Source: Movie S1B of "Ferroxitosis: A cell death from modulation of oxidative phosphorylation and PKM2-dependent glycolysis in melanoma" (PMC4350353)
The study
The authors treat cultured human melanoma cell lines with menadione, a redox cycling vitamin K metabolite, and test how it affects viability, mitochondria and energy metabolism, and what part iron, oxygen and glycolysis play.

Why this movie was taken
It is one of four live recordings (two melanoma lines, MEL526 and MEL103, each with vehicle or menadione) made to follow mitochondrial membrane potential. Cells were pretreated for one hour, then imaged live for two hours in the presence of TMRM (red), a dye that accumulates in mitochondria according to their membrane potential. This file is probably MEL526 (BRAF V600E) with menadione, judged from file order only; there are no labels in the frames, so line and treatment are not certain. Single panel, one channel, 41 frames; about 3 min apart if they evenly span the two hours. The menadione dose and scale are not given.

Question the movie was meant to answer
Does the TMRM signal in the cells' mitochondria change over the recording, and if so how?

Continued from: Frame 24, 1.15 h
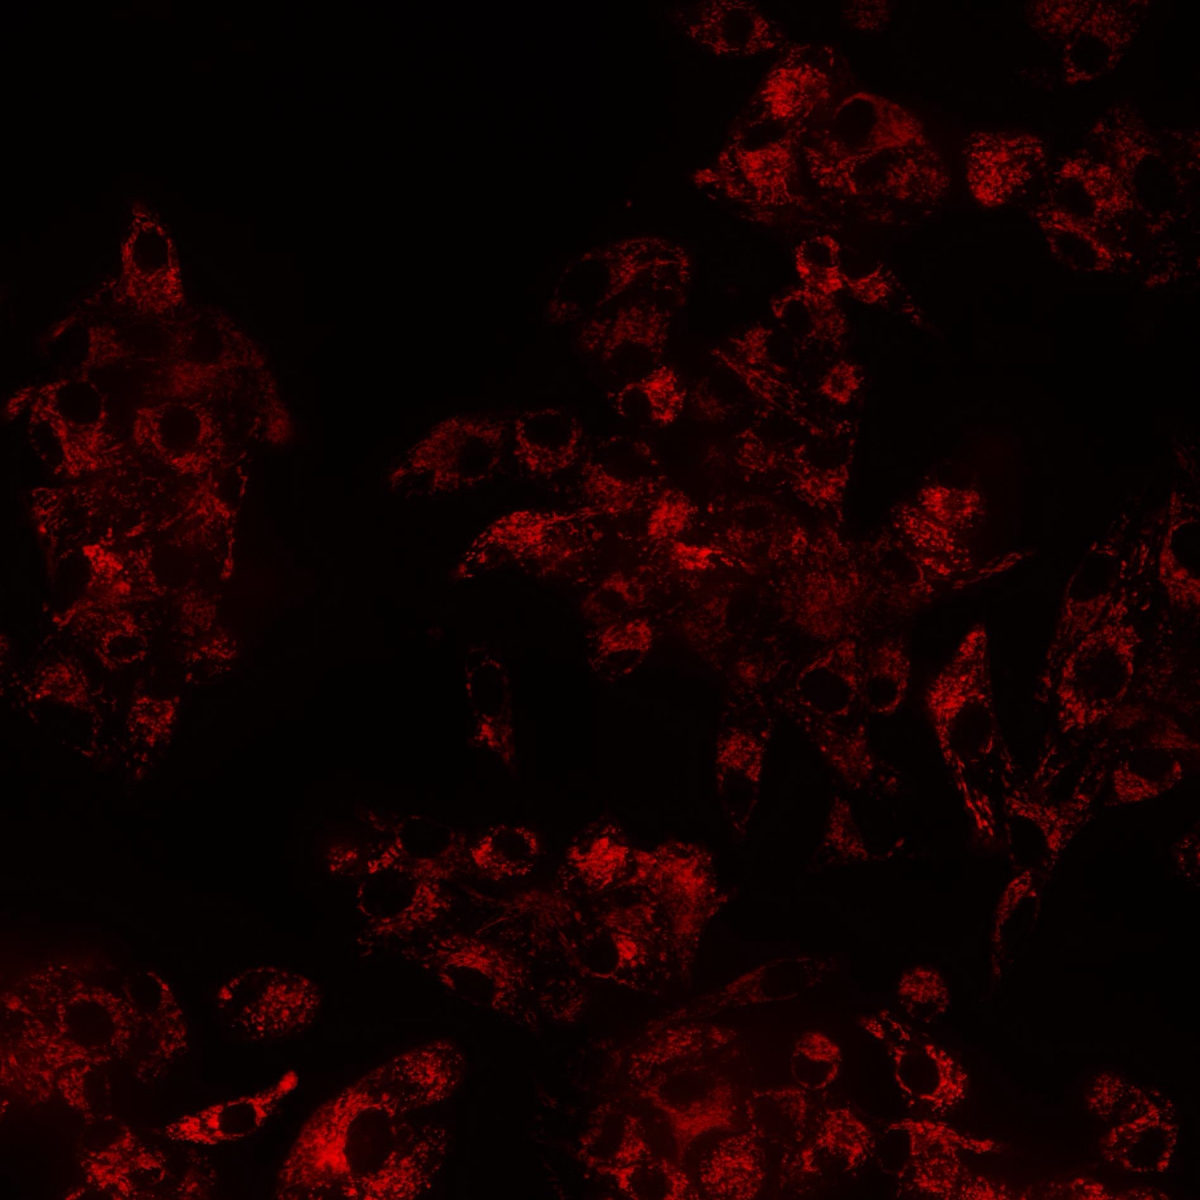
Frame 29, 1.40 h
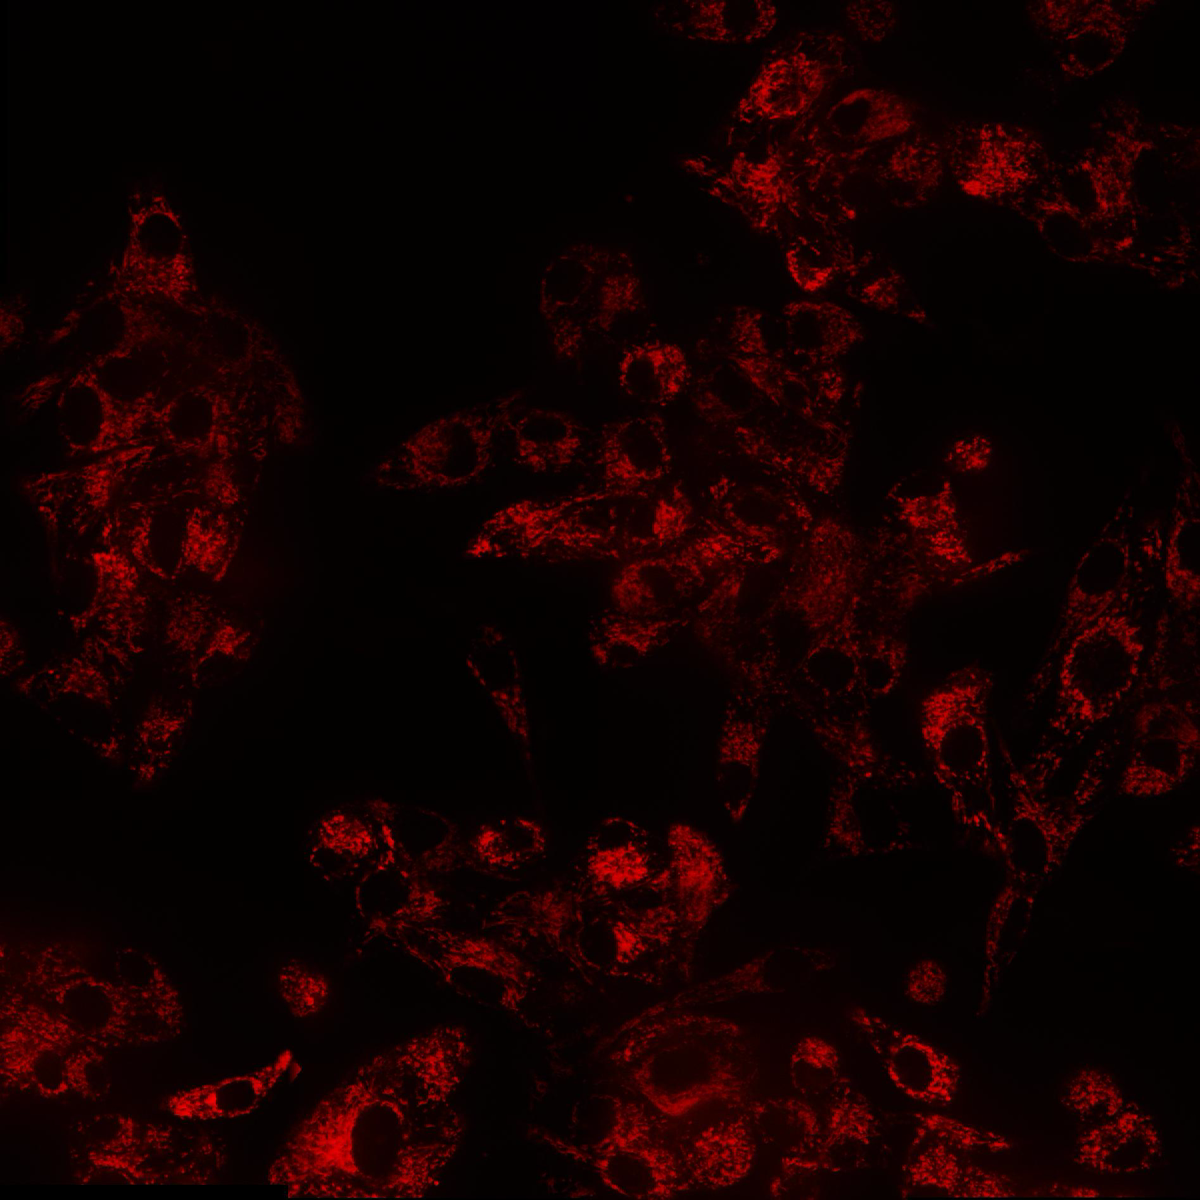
The mitochondria still hold TMRM as distinct granules and threads nearly an hour and a half in, while individual cells both retract and extend. The dim cell in the gap moves further from the lower lobe, and the thread between them becomes a clear fine tail whose tip lies against a rounded cell at the lobe's edge from about 1.25 h. The thread was already there when the cell pulled away, so this is probably a trailing attachment drawn thin rather than a newly grown process. Its mitochondria then string out behind the nucleus into the base of the tail. Its weak signal probably reflects a thin cell with few mitochondria in focus.

Near the lower-left patch, the oval cell that had spread earlier does the opposite, hiding its nucleus and halving its outline into a small ball between 1.20 and 1.40 h. Its granules keep their dye, so contraction precedes any visible depolarisation; detachment, stress or mitotic entry could explain it, and TMRM cannot distinguish them. The tall spindle cell also draws in its upper end and broadens around its nucleus.

At the central patch's outer edge, a haze resolves into a small granular body, probably a raised cell or cell portion entering focus rather than mitochondria repolarising.

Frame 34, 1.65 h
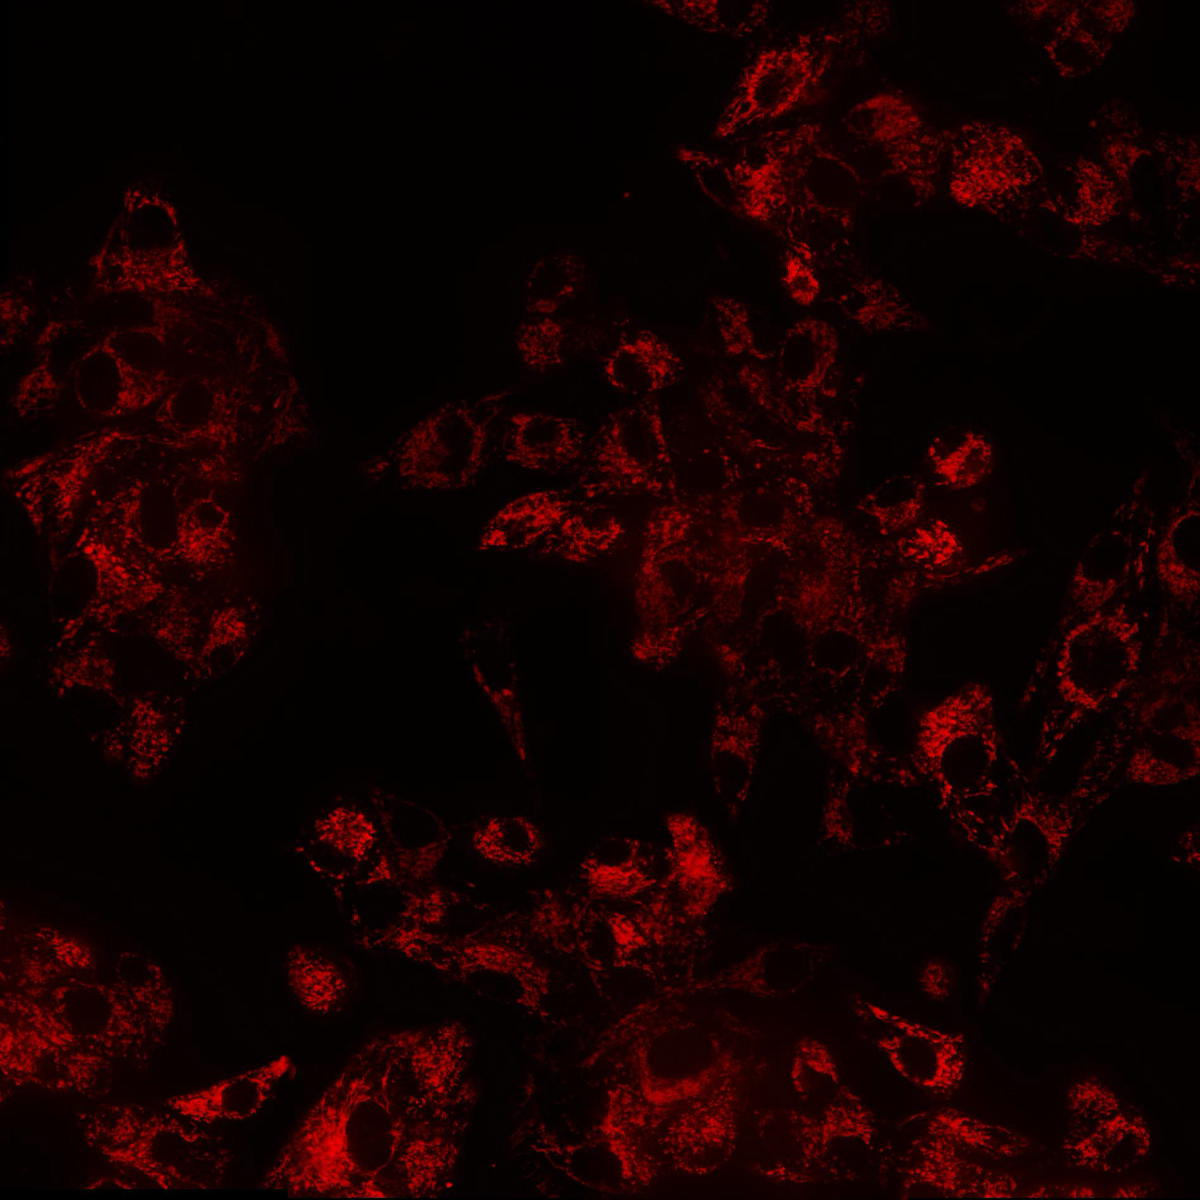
The mitochondria remain polarised in most cells, while cells at the central patch's margin contract and rearrange. The cell whose mitochondria ran in parallel threads into the patch draws them into a short, leaf-shaped body by about 1.55 h, and a dark gap then separates it from its neighbours. It probably pulls in its inner end as contacts loosen. Its granules and threads stay sharp, so it can remodel without losing its potential.

A band of bright mitochondria that ran on from this cell into the patch disappears in the same minutes, leaving weaker, scattered grains. Because the band looked continuous with the retracting cell, withdrawal of that end is the likeliest explanation; the signal over the surrounding interior falls by only about a tenth, so modest local depolarisation is possible but collapse is not supported. At the patch's lower edge, a small granular cell stretches into a slanting strand by about 1.60 h and has shortened again by 1.65 h.

At the patch's outer edge, the small granular body enlarges and brightens while a cell below it opens around its nucleus, consistent with movement into focus and spreading. The ball-shaped cell near the lower-left patch also enlarges modestly, which weakens mitotic entry or detachment as the reason it shrank.

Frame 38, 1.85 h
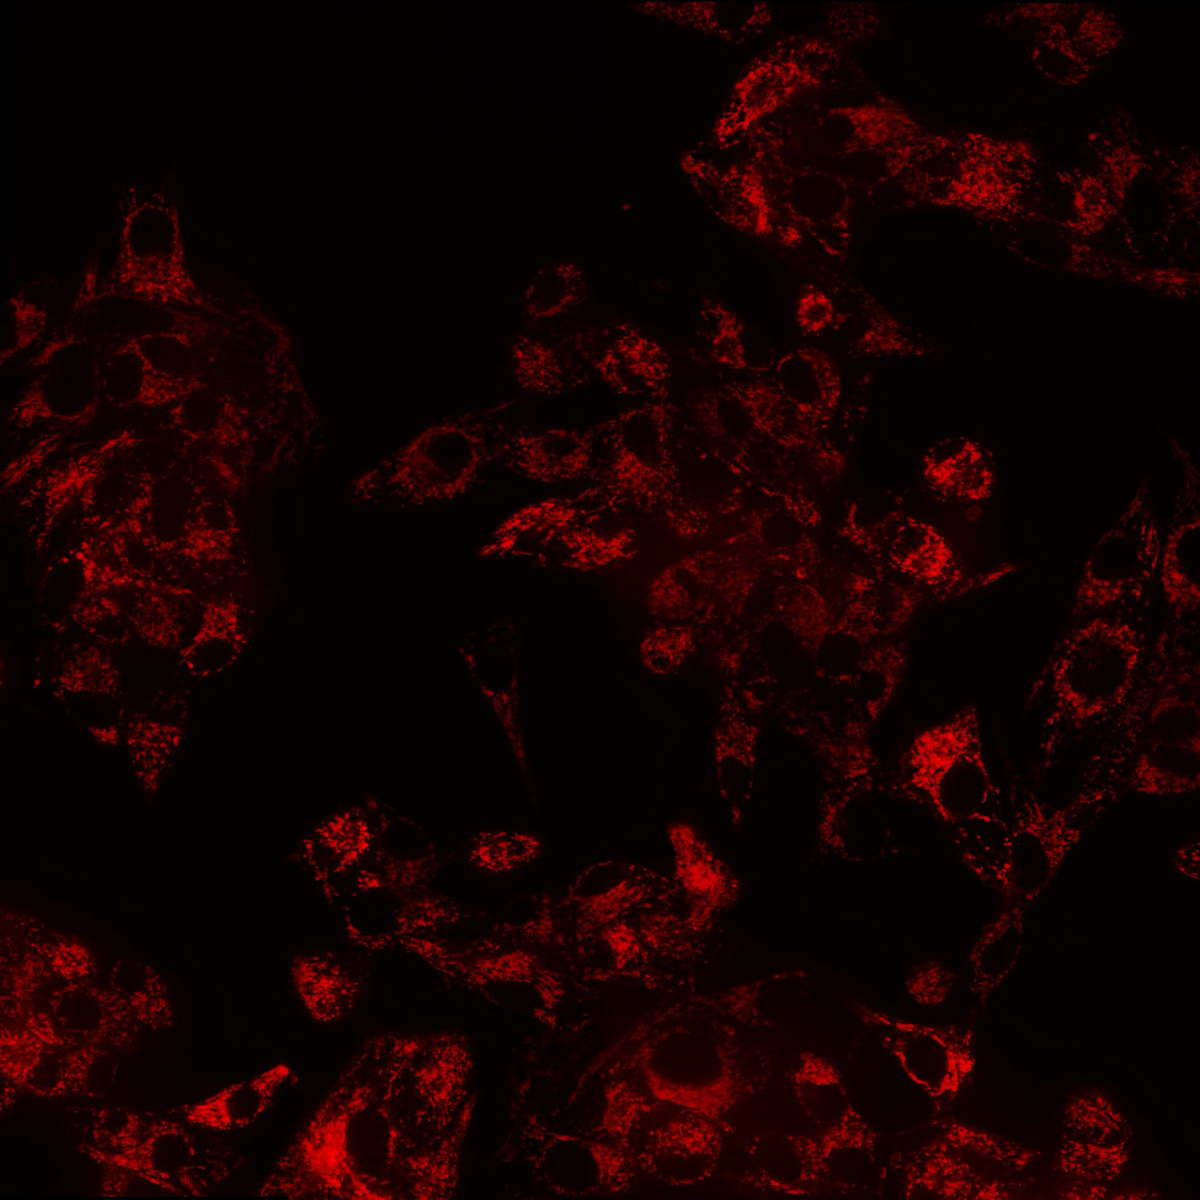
The mitochondria still hold their potential close to two hours in, while cells keep changing their contacts at patch margins. At the central patch's lower-left edge, a lobe of dimmer mitochondria draws in from about 1.75 h and by 1.85 h forms a small rounded body with granules around a dark centre, probably a cell or cell portion pulling free by contraction. Its granules keep their TMRM.

Spreading continues alongside. The bright compact cell at the patch's outer edge opens late, its mitochondria parting around a nucleus, and the ball-shaped cell near the lower-left patch becomes broader and more irregular, further weakening mitotic entry. The leaf-shaped cell stays short but extends slightly inward with sharp threads, so its retraction has not led to collapse.

The patch's interior remains weak and hazy. Threads appearing nearby suggest shifting overlap or focus, though modest depolarisation there cannot be excluded. If menadione is present, it has produced no visible general loss of potential.

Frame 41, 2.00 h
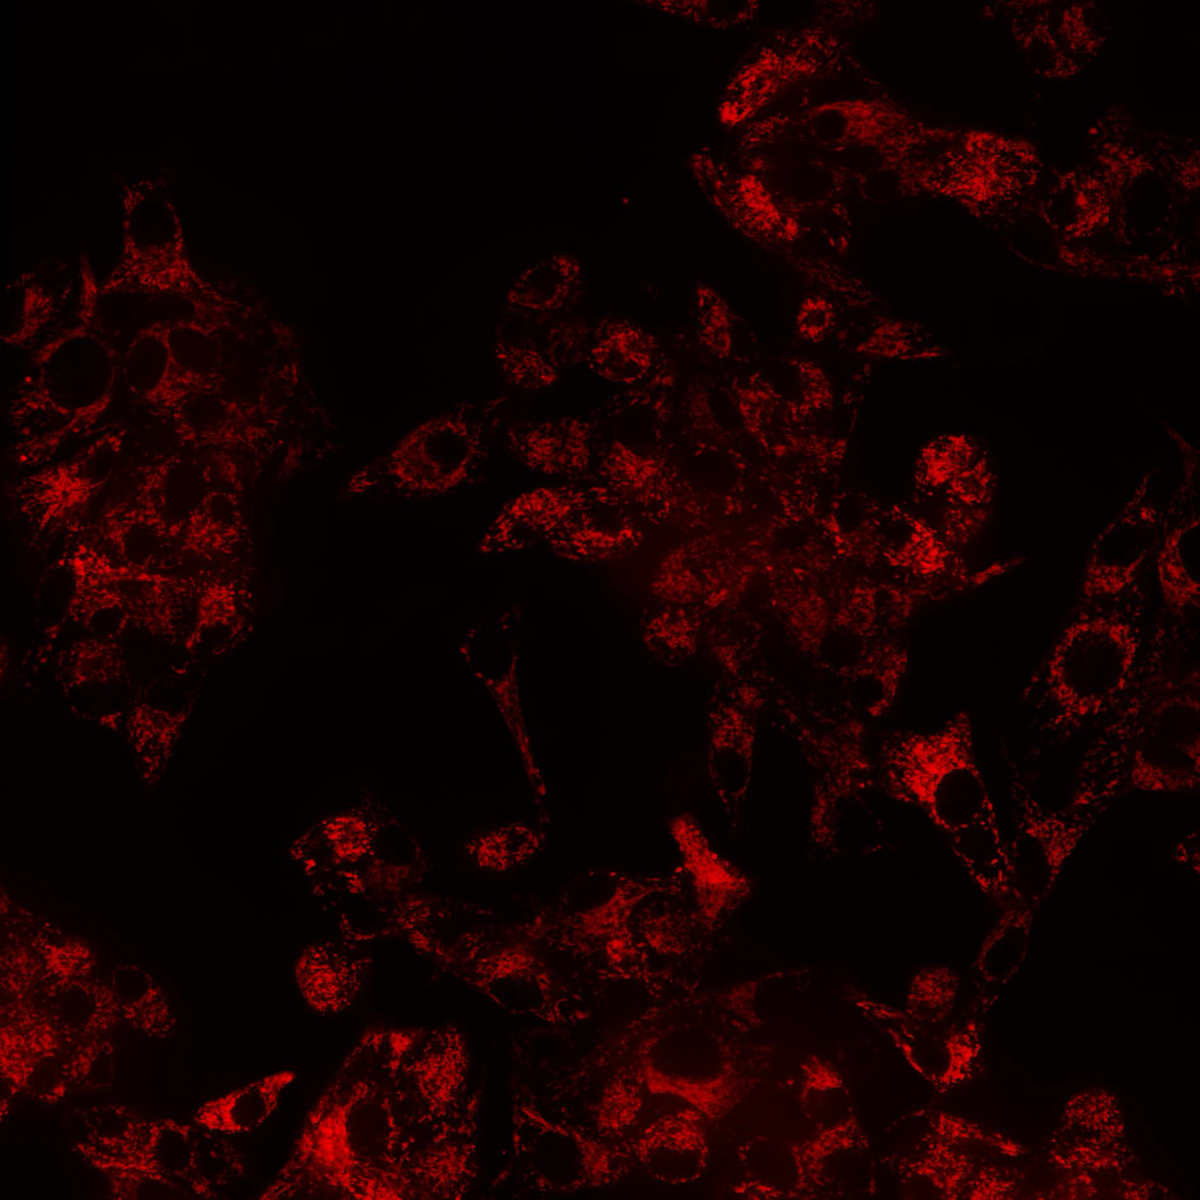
The mitochondria end the two hours still polarised in most cells, with TMRM concentrated in granules and threads, about two and a half times the starting signal and no general release into the cytoplasm. The companion dish of the same line, probably vehicle, brightens by about threefold, so the rise itself is no sign of menadione. If this is the menadione dish, the gradient has survived the redox load, whether through respiration or reversed ATP synthase. A small shift, or one completed during pretreatment, would still be missed.

The dim cell in the gap now sends mitochondria down the fine tail that already spanned to the rounded cell on the lower lobe: the tip is almost empty at 1.85 h and holds granules by 1.95 h, probably through microtubule transport. This dim cell therefore remains polarised and active.

The small body at the central patch's lower-left edge fills its dark centre with granules and broadens against its neighbours, so my suggestion that it was pulling free now looks wrong. At the patch's lower tip, the mitochondria around the oval cell's nucleus and in its neighbour keep their signal, with only small shifts in outline, so there is no sign of collapse there.

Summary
Melanoma mitochondria hold an inside-negative voltage, built by respiratory proton pumping or, when respiration fails, by ATP synthase running in reverse. TMRM follows this voltage into the matrix. At 0.00 h the dye already marks granules and threads around dark nuclei, dimly and unevenly. Signal doubles by 0.95 h, then climbs more slowly, by about 15% from 1.15 to 2.00 h, ending near two and a half times its start. Crowding explains little of this, since the area covered by cells hardly changes after 0.40 h and spread spindle cells brighten too. No group of cells releases its dye.

Meanwhile the cells remodel. Many contract between 0.25 and 0.45 h, and gaps open between patches. From 0.75 h, contraction and spreading run side by side, and mitochondria enter processes, most clearly the thin tail of a dim cell between the central patch and its separated lower lobe. Actomyosin and microtubule motors probably drive this. Such activity implies a working ATP supply, but TMRM cannot show whether respiration or glycolysis provides it.

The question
The TMRM signal does change: it rises steeply over roughly the first hour and slowly afterwards, with no general loss. The frames at 0.00, 0.50 and 0.95 h show the steep rise; those at 1.15 and 2.00 h show the slower one and the retained granules.

The companion recordings make a menadione-specific rise unlikely. The other dish of this line, probably vehicle, brightens threefold, and both dishes of the other line also brighten, by about 1.5 to 1.7 times. Slow dye loading is the simplest shared cause: in pancreatic β-cells, TMRM was calculated to need 34 minutes for 90% equilibration even with a loading accelerator (PMC4942067). Modest hyperpolarisation or a more negative plasma membrane could add to it, and if the dye were loaded at quenching concentrations, mild depolarisation could brighten it. So, if this is the menadione dish, the drug causes no collapse within three hours of exposure. This agrees with the authors' legend, which says menadione does not depolarise mitochondria. A small difference cannot be judged, because the dishes start at different brightness and cell density, treatment is inferred from file order, and pretreatment came before imaging.

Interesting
The dim cell separates from the lower lobe and stays joined to it by a thread, whose tip lies against a rounded cell from about 1.25 h. Mitochondria fill the tail to its tip by about 1.95 h. It could be a trailing attachment or a contact that exchanges material. The thread and its filling are clear; transfer is speculation. Mixing cells carrying differently tagged mitochondria, with a membrane marker, would test it.

Many cells contract from 0.25 h, just after a sudden step in signal that appears in all four recordings within about three minutes. The probable vehicle dish of this line contracts even more, while the other line hardly does. A handling or light disturbance to which this line is sensitive fits better than redox stress from menadione. I am sure of the shared timing, not of its cause. Repeat with an undisturbed stage and reduced illumination, then add a ROCK inhibitor to test for actomyosin.

Neighbouring cells differ widely in TMRM, and the dim cell in the gap stays weak while remaining active. This could reflect metabolic differences, mitochondrial mass or dye efflux. The variation is clear; its meaning is uncertain because of focal depth. Z-stacks with a potential-independent mitochondrial marker, an efflux blocker and endpoint FCCP and oligomycin would separate these.

